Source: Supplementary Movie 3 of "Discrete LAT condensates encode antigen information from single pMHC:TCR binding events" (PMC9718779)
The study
The authors place living primary mouse T cells on a glass-supported lipid bilayer that stands in for an antigen-presenting cell. The bilayer carries the adhesion protein ICAM-1 and peptide-MHC (pMHC), the ligand of the T cell receptor (TCR). They study how pMHC binding to TCR relates to the behaviour of LAT, a membrane-anchored signalling scaffold protein, and to T cell activation.

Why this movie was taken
It is the low-antigen example in a comparison of pMHC densities. A primary mouse CD4+ T cell with the transgenic AND TCR, expressing LAT-eGFP, is deposited onto a bilayer with ICAM-1 and 0.43 molecules per µm² of the agonist MCC pMHC. Single panel, TIRF microscopy at 37 °C, so mainly LAT-eGFP at or near the membrane touching the bilayer is seen. Colour appears to code LAT-eGFP intensity (dark purple low, yellow high; no colour key given). pMHC is not shown. 200 frames, about 2.4 s apart; printed clock 2.3 to 472.3 s (its zero is not explained). Scale bar 4 µm.

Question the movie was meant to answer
How is LAT distributed across the cell-bilayer contact over time at this low antigen density?

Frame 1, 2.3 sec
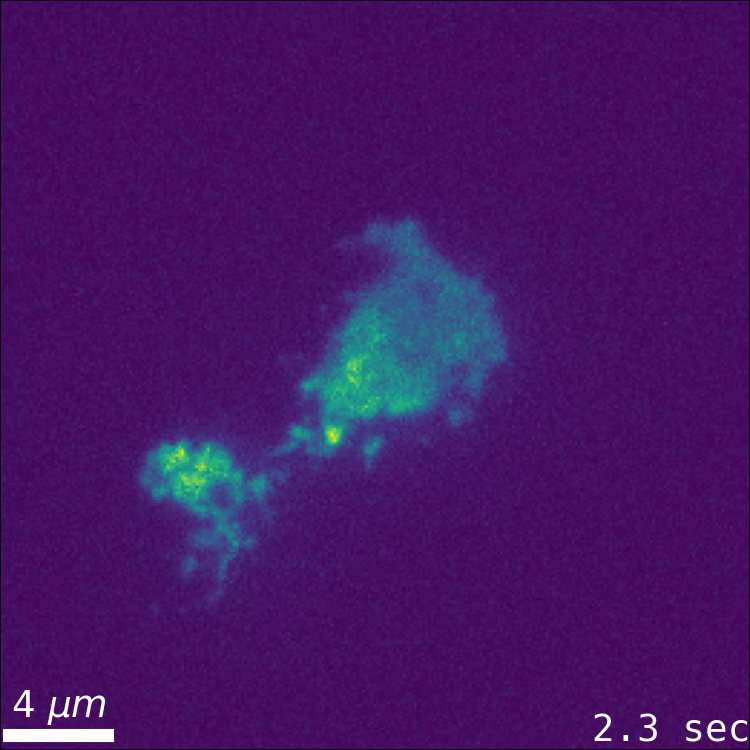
The T cell has already gripped the bilayer and looks polarised, as T cells crawling on ICAM-1 usually do. Its integrin LFA-1 binds ICAM-1 and holds the membrane close enough for TCRs to sample pMHC. From other work, a bound TCR is phosphorylated by Lck and recruits ZAP-70, which phosphorylates LAT; Grb2, SOS and PLCγ1 then crosslink LAT into local condensates that pass the signal toward Ras and calcium. At 0.43 pMHC per µm², the main contact, roughly 30 µm², would cover only a dozen or so ligands, so the experiment asks whether such sparse binding visibly reorganises LAT.

Now LAT spreads across a broad, thin lamella-like sheet, dim and fairly even on its outer side and denser toward the narrow side. There, a patchy strand of membrane contacts leads to a second, lumpy, LAT-rich footprint several micrometres away. This is probably the cell's uropod, though a neighbouring cell or shed membrane is possible. The compact bright spots, including one at the sheet's edge, could be LAT condensates, but folded membrane or LAT-bearing vesicles near the glass would look the same. With pMHC unseen and only one time point, none can be assigned to a TCR binding event; how spots appear and fade will be more telling.

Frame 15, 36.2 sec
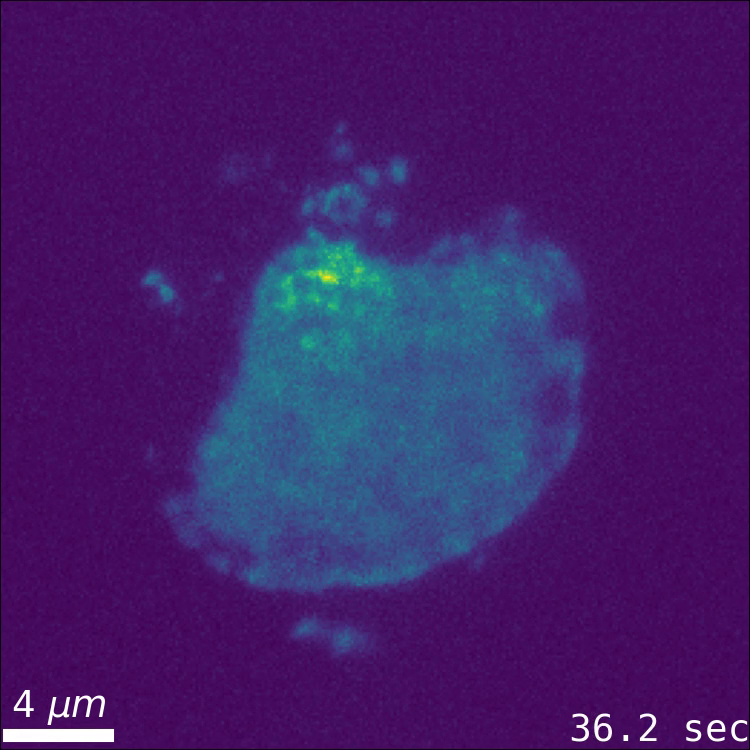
The T cell abandons its first lamella and spreads in a new direction, probably as actin polymerisation shifts to the opposite side while LFA-1 engages fresh ICAM-1. The first sheet does not simply pull back: its tip runs on by about 8 µm between 7 and 17 s while the sheet narrows to a strip, which breaks by about 20 s. A last fragment fades by about 27 s, as if the cell could not supply or anchor two fronts at once. Meanwhile a loop of membrane touches down between the two original footprints, fills in, and from about 25 s expands rapidly into a smooth-edged contact of roughly 145 µm². The lumpy footprint shrinks to a few outlying spots, suggesting it belonged to this cell but weakening my fixed-uropod reading.

LAT is fairly even across the new lamella. The brightest, granular LAT lies opposite the advancing edge, where ruffled membrane or LAT-bearing vesicles near the glass could account for it as well as condensates could. A bright spot recurs there, but I cannot be sure it is one structure. The larger contact would cover about 60 pMHC, yet LAT shows no obvious lamella-wide clustering; dark gaps along one margin are probably lifted membrane.

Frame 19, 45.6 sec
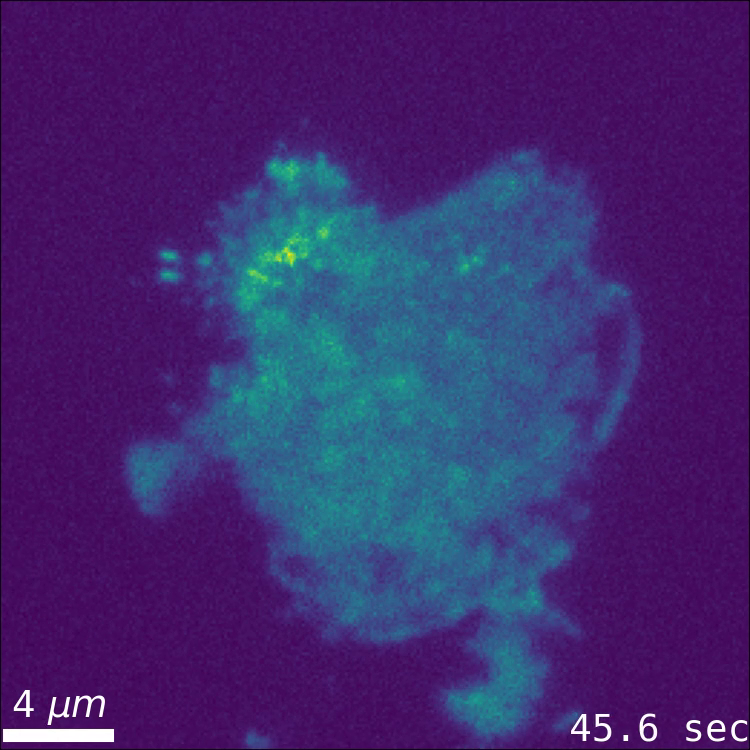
The T cell's single smooth front breaks into several competing protrusions, so it is now spreading and probing in many directions rather than crawling in one. One lobe extends beside the LAT-rich region, and on the far side a strip of membrane touches down just outside the margin and grows within about 7 s into a broad footprint several micrometres beyond it. Another flank advances, then pulls back to leave a small patch of contact. The edge often lands ahead of the main contact as a thin arc: one gap has since filled in while another remains open, as expected if actin-driven ruffles arch over the bilayer before LFA-1 anchors them.

LAT becomes more mottled across the centre, but these diffuse patches shift between frames, so uneven membrane height explains them at least as well as TCR-triggered condensation. The brightest granules stay in the same region while the membrane around them spreads outward, so this region is no longer simply a trailing rear. A small pair of spots in the new lobe is a possible condensate, if it persists.

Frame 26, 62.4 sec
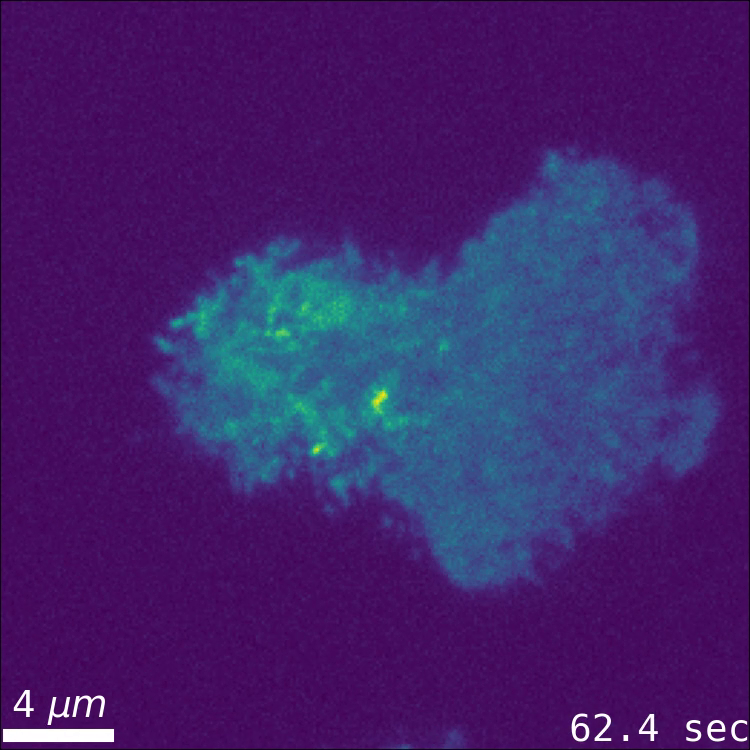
The T cell resolves its competing protrusions and repolarises into one broad lamella and a compact LAT-rich rear. Ruffles keep landing as arcs beyond the lower flank until 60 s, but none holds; that flank retracts while the opposite front and upper lobe advance. Actin-driven protrusion has probably become concentrated there, with actomyosin contraction pulling in the flank. The granular region now has a ragged margin, like membrane peeling from ICAM-1 adhesions, so I withdraw my view that it was no longer a trailing rear.

LAT's central mottling fades to a nearly even lamella, favouring changing membrane height over condensation. The pair of spots is faint by 50 s and then untraceable. A better condensate candidate appears at the rear–lamella boundary: a faint spot at 55 s brightens over about 7 s to become the brightest structure, drifting roughly 1 µm. Local growth fits LAT assembly, but its position beside the folded rear leaves a membrane fold or vesicle possible.

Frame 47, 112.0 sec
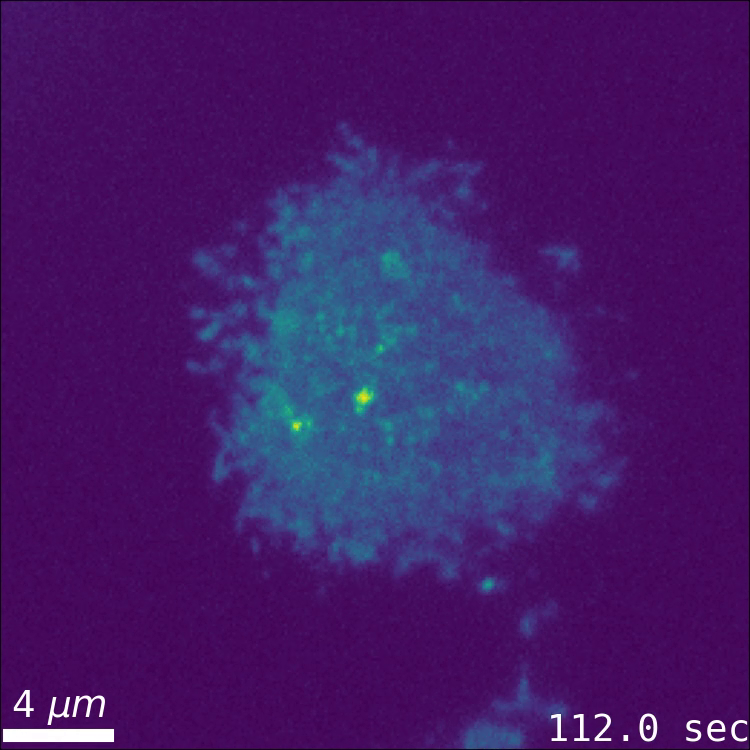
The T cell gives up its polarised shape and rounds into a broad, roughly symmetric contact. The lamella's lower lobe breaks into patches by 70 s, the front withdraws through about 88 s, and a patchy outpost beyond it soon lifts. By 95 s the front-rear difference in LAT has largely evened out, and finger-like contacts ring the margin. In other work, TCR-triggered calcium makes T cells stop and round up; that could explain this, but calcium is not measured and earlier reorientations were brief.

LAT now forms discrete spots inside the flat contact. One is bright by 79 s and stays within about 0.5 µm until 102 s, dimming; another, nearer the old rear, recurs through 112 s. A central spot goes from faint to brightest between 102 and 112 s. Such appearance and fading, with most LAT still diffuse, fits sparse TCR-driven condensates better than shifting folds, though vesicles remain possible. The earlier boundary candidate breaks into fainter granules by 79 s. Membrane below is probably a neighbour's.

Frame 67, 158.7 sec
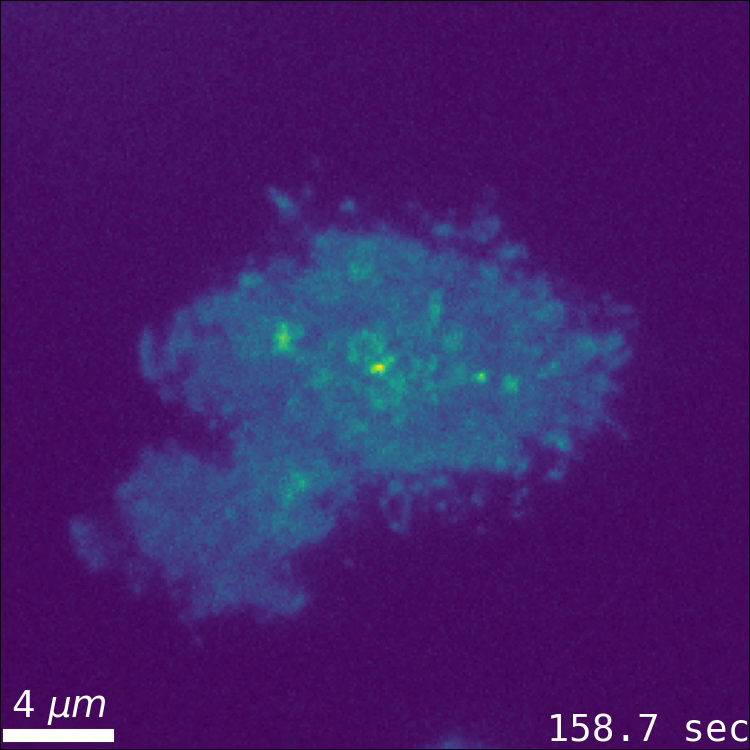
The T cell holds its rounded, finger-fringed contact only until about 130 s, then reaches out twice on one side, so the rounding was a pause rather than a settled stop. Membrane loops and patches land below the contact first but do not hold; the patch at 128 s joins the cell by a thin neck, so some of the membrane I called a neighbour's was probably its own. A lower-left lobe then lands behind an arc and covers about 20 µm² by 138 s, lifts back to a stub by 147 s, and spreads again to a similar size by 158 s. Actin protrusion probably restarts there after the first lobe fails to anchor. Another protrusion lands on the adjacent flank and broadens by 158 s as the upper margin retracts.

LAT keeps a few discrete spots throughout. The central one stays within about 1 µm until roughly 144 s despite this remodelling, favouring a LAT condensate over a passing fold, though a vesicle could persist too. A neighbouring spot moves about 1.7 µm toward it. By 149 s the central spot has frayed into faint granules and the neighbour is the brightest structure beside them, so one spot probably dispersed rather than the two merging. Another spot is bright near the margin at 151 s. An upper spot moves inward as its edge retracts, probably carried by actin flow. The new lobe's LAT is mostly even, so membrane contact alone does not produce bright spots.

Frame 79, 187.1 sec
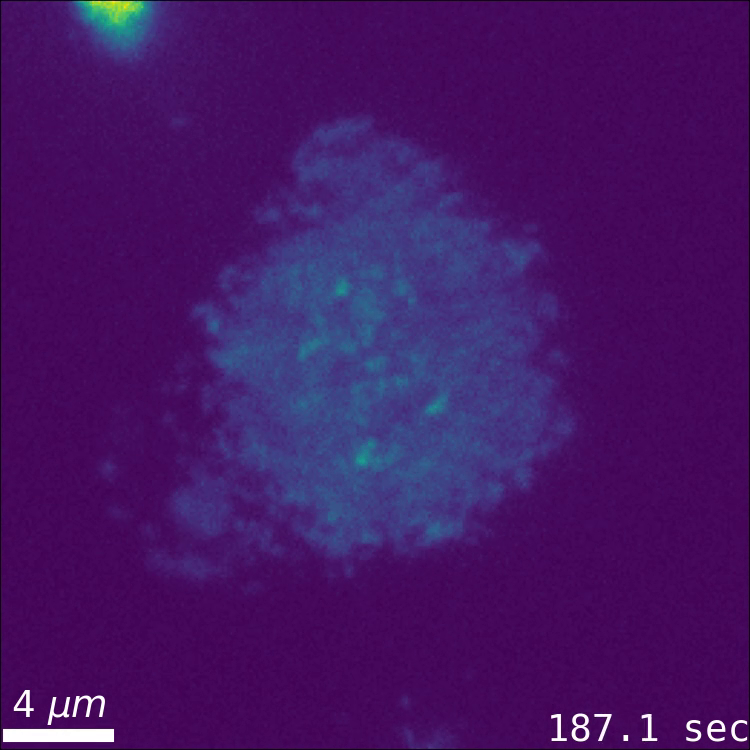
The T cell gives up the lobe it had begun extending and rounds up again, so its polarity remains unstable. The lobe widens through about 168 s, narrows from 173 s and peels away by 187 s, leaving faint patches of contact. Actin-driven spreading there probably gave way to contraction and loss of LFA-1 anchorage. Within the last 5 s a new protrusion lands on the opposite flank.

The LAT spot near the right margin moves inward about 2 µm after 168 s as that margin retracts, at roughly 0.1 µm/s, a speed compatible with actin flow. The left spot persists, becoming elongated, while the central one, which had outlasted its dispersing neighbour, fades among granules by about 173 s. A spot below it stands out from then on. This turnover fits a few local condensates, though vesicles remain possible.

The overall dimming from 182 s coincides with a very bright object, probably another LAT-eGFP cell, entering at the corner, so it is probably display rescaling, not LAT loss. My earlier frame-to-frame brightness comparisons therefore need caution.

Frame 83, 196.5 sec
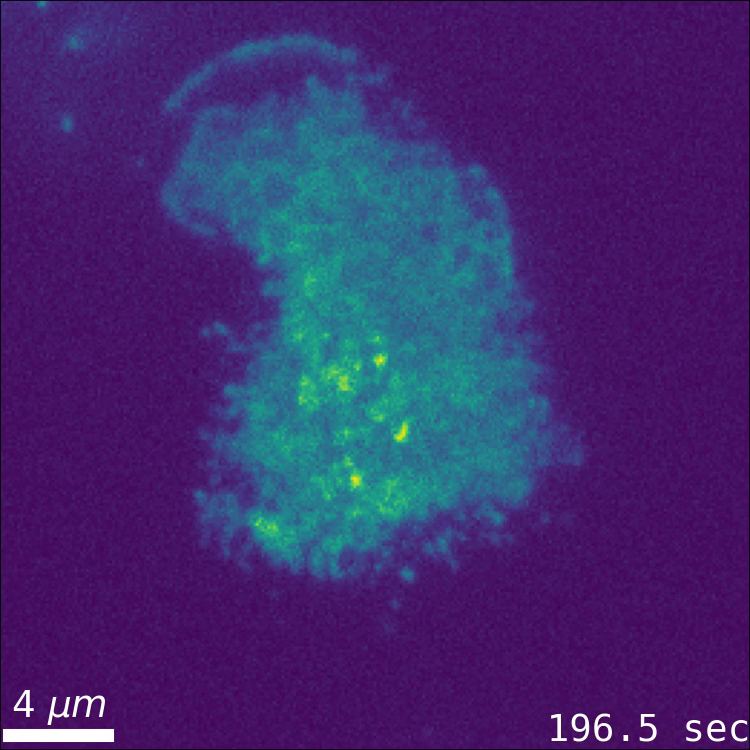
The T cell turns the new upper protrusion into a broad leading lobe and becomes polarised again. A membrane arc lands ahead of the lobe and advances about 3 µm, while contact fills in behind it. This order fits actin-driven ruffles touching down before LFA-1 secures them, and here the contact holds. The adjacent flank draws in, making the cell bean-shaped, as the last patches of the abandoned lobe disappear. Contraction probably helps withdraw that side.

LAT is mostly even in the fresh lobe, while bright spots stay in the older contact, again showing that landing alone does not concentrate LAT. The right spot can be followed about 1.6 µm inward and away from the new front, at nearly 0.2 µm/s, and the lower one shifts rearward too; actin flow could carry either condensates or vesicles. The more central spots cannot be matched reliably.

Signal rebounds when the bright object vanishes, probably by lifting off, confirming that the earlier dimming was display rescaling. The brightening is not new LAT recruitment.

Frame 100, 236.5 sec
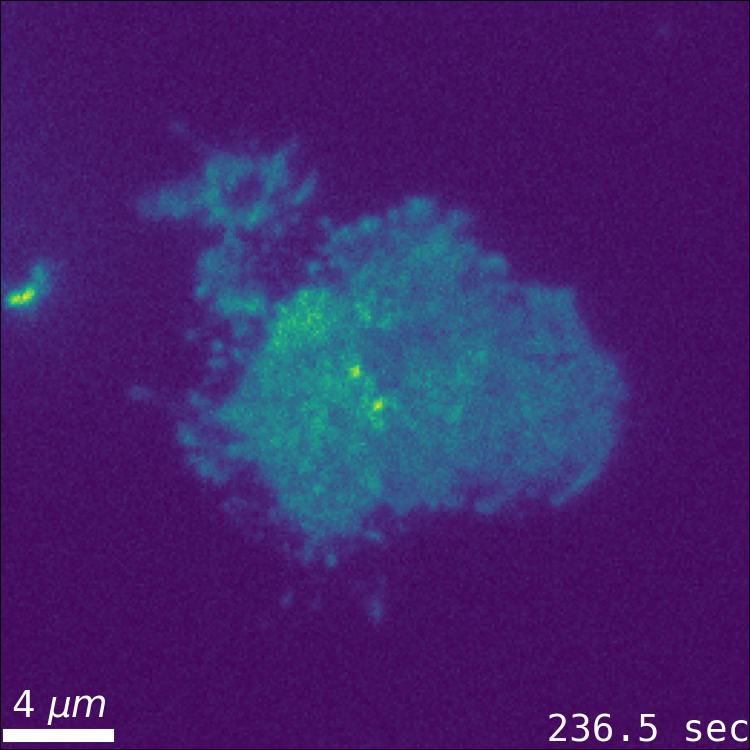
The T cell reverses polarity again: its former rear becomes the front, and the lobe I described as holding proves temporary. That lobe first widens to either side by about 210 s as the rear narrows among retraction-fibre-like threads, probably under contraction. By 222 s, a second lobe spreads from the old rear, leaving a waist between competing fronts. The new front wins: an arc lands ahead by 229 s, then contact fills in behind it, although its outermost edge withdraws by about 1 µm. The losing lobe thins and breaks into a ring and patches, as if its last ICAM-1 adhesions are peeling away.

LAT is densest at the waist, in a broad patch that then lies beside the abandoned lobe; gathered or folded membrane explains this better than discrete TCR-triggered condensates. Two compact LAT spots remain in the older contact and, if correctly matched after 229 s, move 1–1.5 µm away from the new front, compatible with actin flow carrying condensates or vesicles. Fresh contact again lacks bright spots.

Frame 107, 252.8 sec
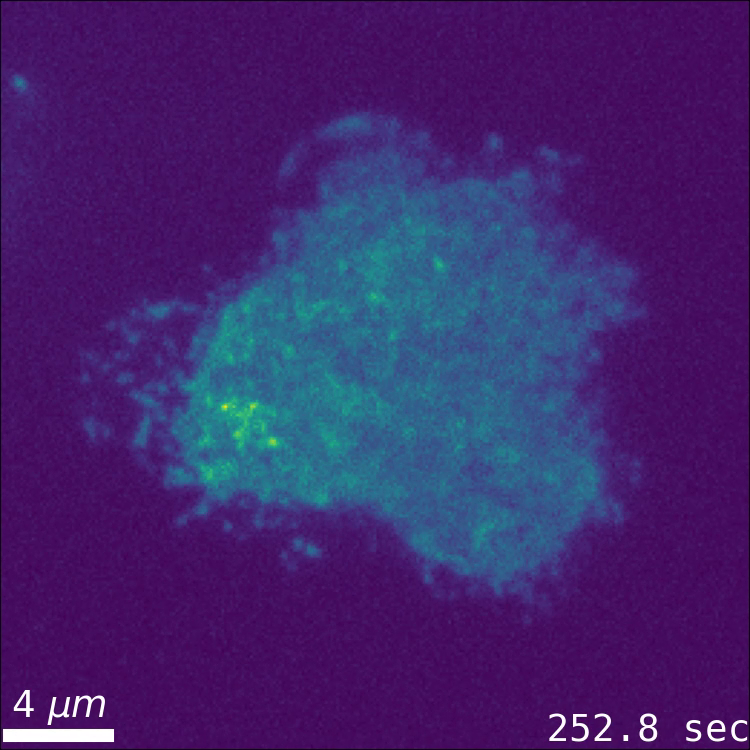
The T cell consolidates its reversed polarity into a broad, multi-lobed front and a compact rear. The abandoned lobe collapses to a patch by 239 s, breaks up by 243 s and leaves short, retraction-fibre-like contacts. The new front splits: a lower lobe advances and holds while the flank between lobes draws in, and at the end an arc lands ahead of the upper edge. Actin-driven protrusion is probably spread among competing sites again.

Two LAT spots are the most informative here. The lower of the previous pair can be followed about 4 µm toward the rear, at roughly 0.25 µm/s, ending among several granules. Another appears near the upper edge within one frame at 243 s, moves nearly 3 µm the same way and fades. Rearward actin flow, with the cell body shifting, could carry both. Abrupt onset fits local LAT condensation, but a vesicle reaching the membrane would look alike. Most LAT stays diffuse, and the dense patch disperses, supporting gathered membrane.

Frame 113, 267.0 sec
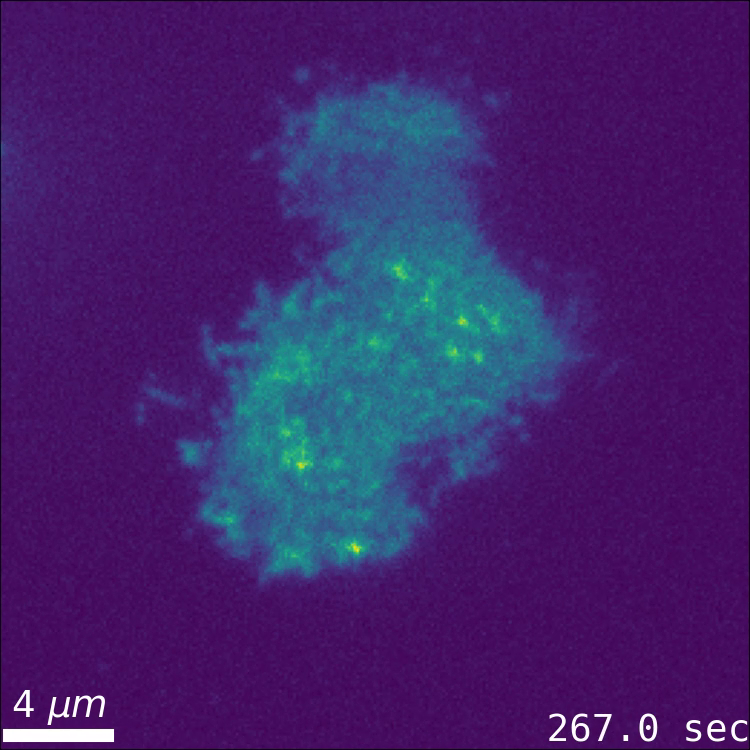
The T cell trades one broad front for a narrow new one. The upper arc advances nearly 3 µm by about 262 s, roughly 0.3 µm/s, and contact fills in behind it, consistent with actin protrusion now concentrated there; its rim then withdraws over 1 µm, leaving a blunt lobe on a thick neck. The lower lobe I said was holding retracts from 257 s and its flank peels into patches, while the right front frays. Contraction and limited membrane or actin supply probably link these losses to the new growth.

LAT brightens into a loose cluster of spots near the lobe's base; one appears there abruptly at 262 s. Another spot intensifies in a small contact just outside the old lower margin, which spreading membrane then surrounds, an exception to fresh contact lacking spots. Condensates or vesicles could explain these. After 262 s, spots in three regions shift about 2 µm in the same direction, so whole-cell sliding or stage drift explains that better than actin flow. Most LAT stays diffuse.

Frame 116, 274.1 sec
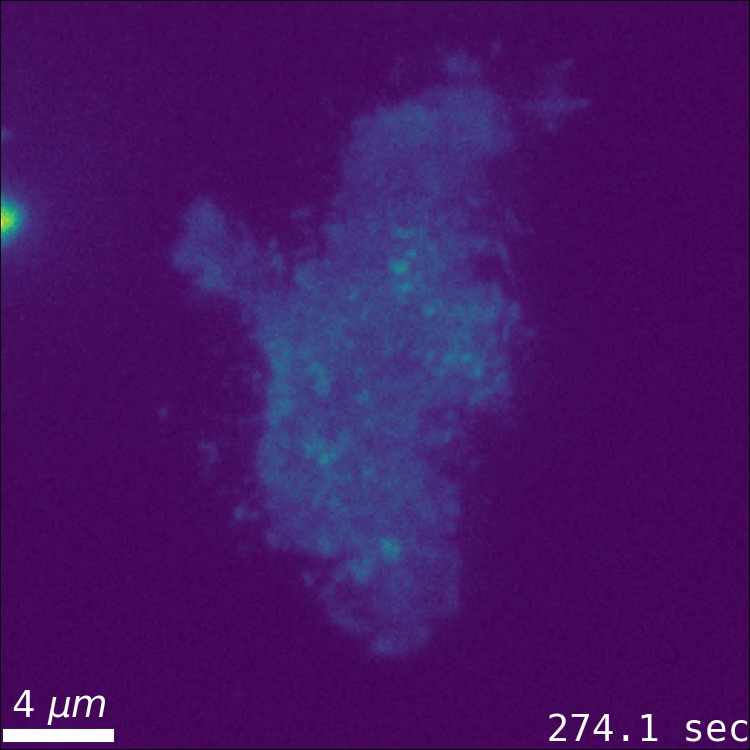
The T cell stretches along one axis, protruding from both ends as its flanks draw in, so the trade for a single upper front I described did not last. The right and lower-left margins each withdraw about 2 µm, the latter leaving scattered contacts, probably through contraction and loss of LFA-1 anchorage. The lower end advances nearly 3 µm into a smooth lobe, while the upper lobe loses its left side and extends slightly right, with a patch landing beyond it. Small contacts off the upper-left flank also broaden into a third lobe on a narrow neck.

At the upper lobe's base, one LAT spot brightens by 269 s, stays within about 0.5 µm, then resolves into a short string of spots. Its near-fixed position amid remodelling fits a local LAT condensate better than passive carriage by flow, though a vesicle docked near the membrane remains possible. Fresh lobes again contain mostly even LAT. The final dimming accompanies a very bright object at the field's edge, so it is probably display rescaling.

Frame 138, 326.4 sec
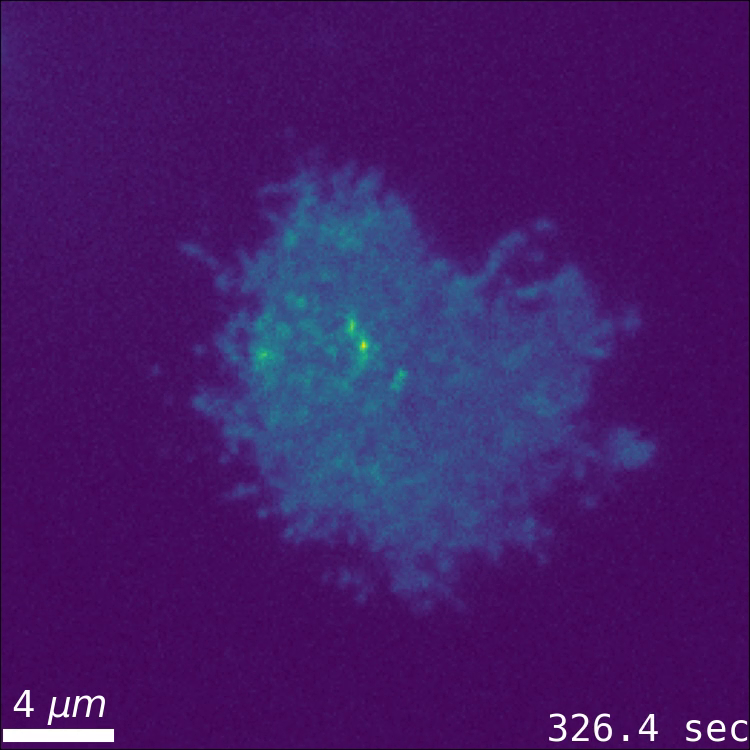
The T cell abandons its stretched shape and rounds up, then begins to repolarise. The upper-left lobe is gone by 284 s. At the lower end arcs land from 276 s and fill in by 291 s, but that lobe then withdraws about 4 µm within 10 s, probably as contraction overcomes its LFA-1 anchorage; a short right-hand lobe at 281–288 s does not hold either. A finger-fringed, roughly oval contact persists to about 317 s, another pause like the earlier one. TCR-triggered calcium could cause it, but is unmeasured. By 326 s a broad, ruffled lobe spreads to the right.

LAT spots behave more coherently here. One can be followed from the spot that brightened at the upper lobe's base at 269 s until about 319 s, roughly 50 s, although it splits and recompacts. From 291 to 300 s it and a second spot in the upper contact shift inward together, at roughly 0.15–0.2 µm/s, then slow near the centre, where four spots sit close by 317 s. Since the upper margin barely retracts, centripetal actin flow carrying LAT condensates fits well, as for TCR microclusters in other work, though vesicles or whole-cell sliding remain possible. By 326 s the brightest spots stay in the older half while the new lobe's LAT is dimmer and mostly even.

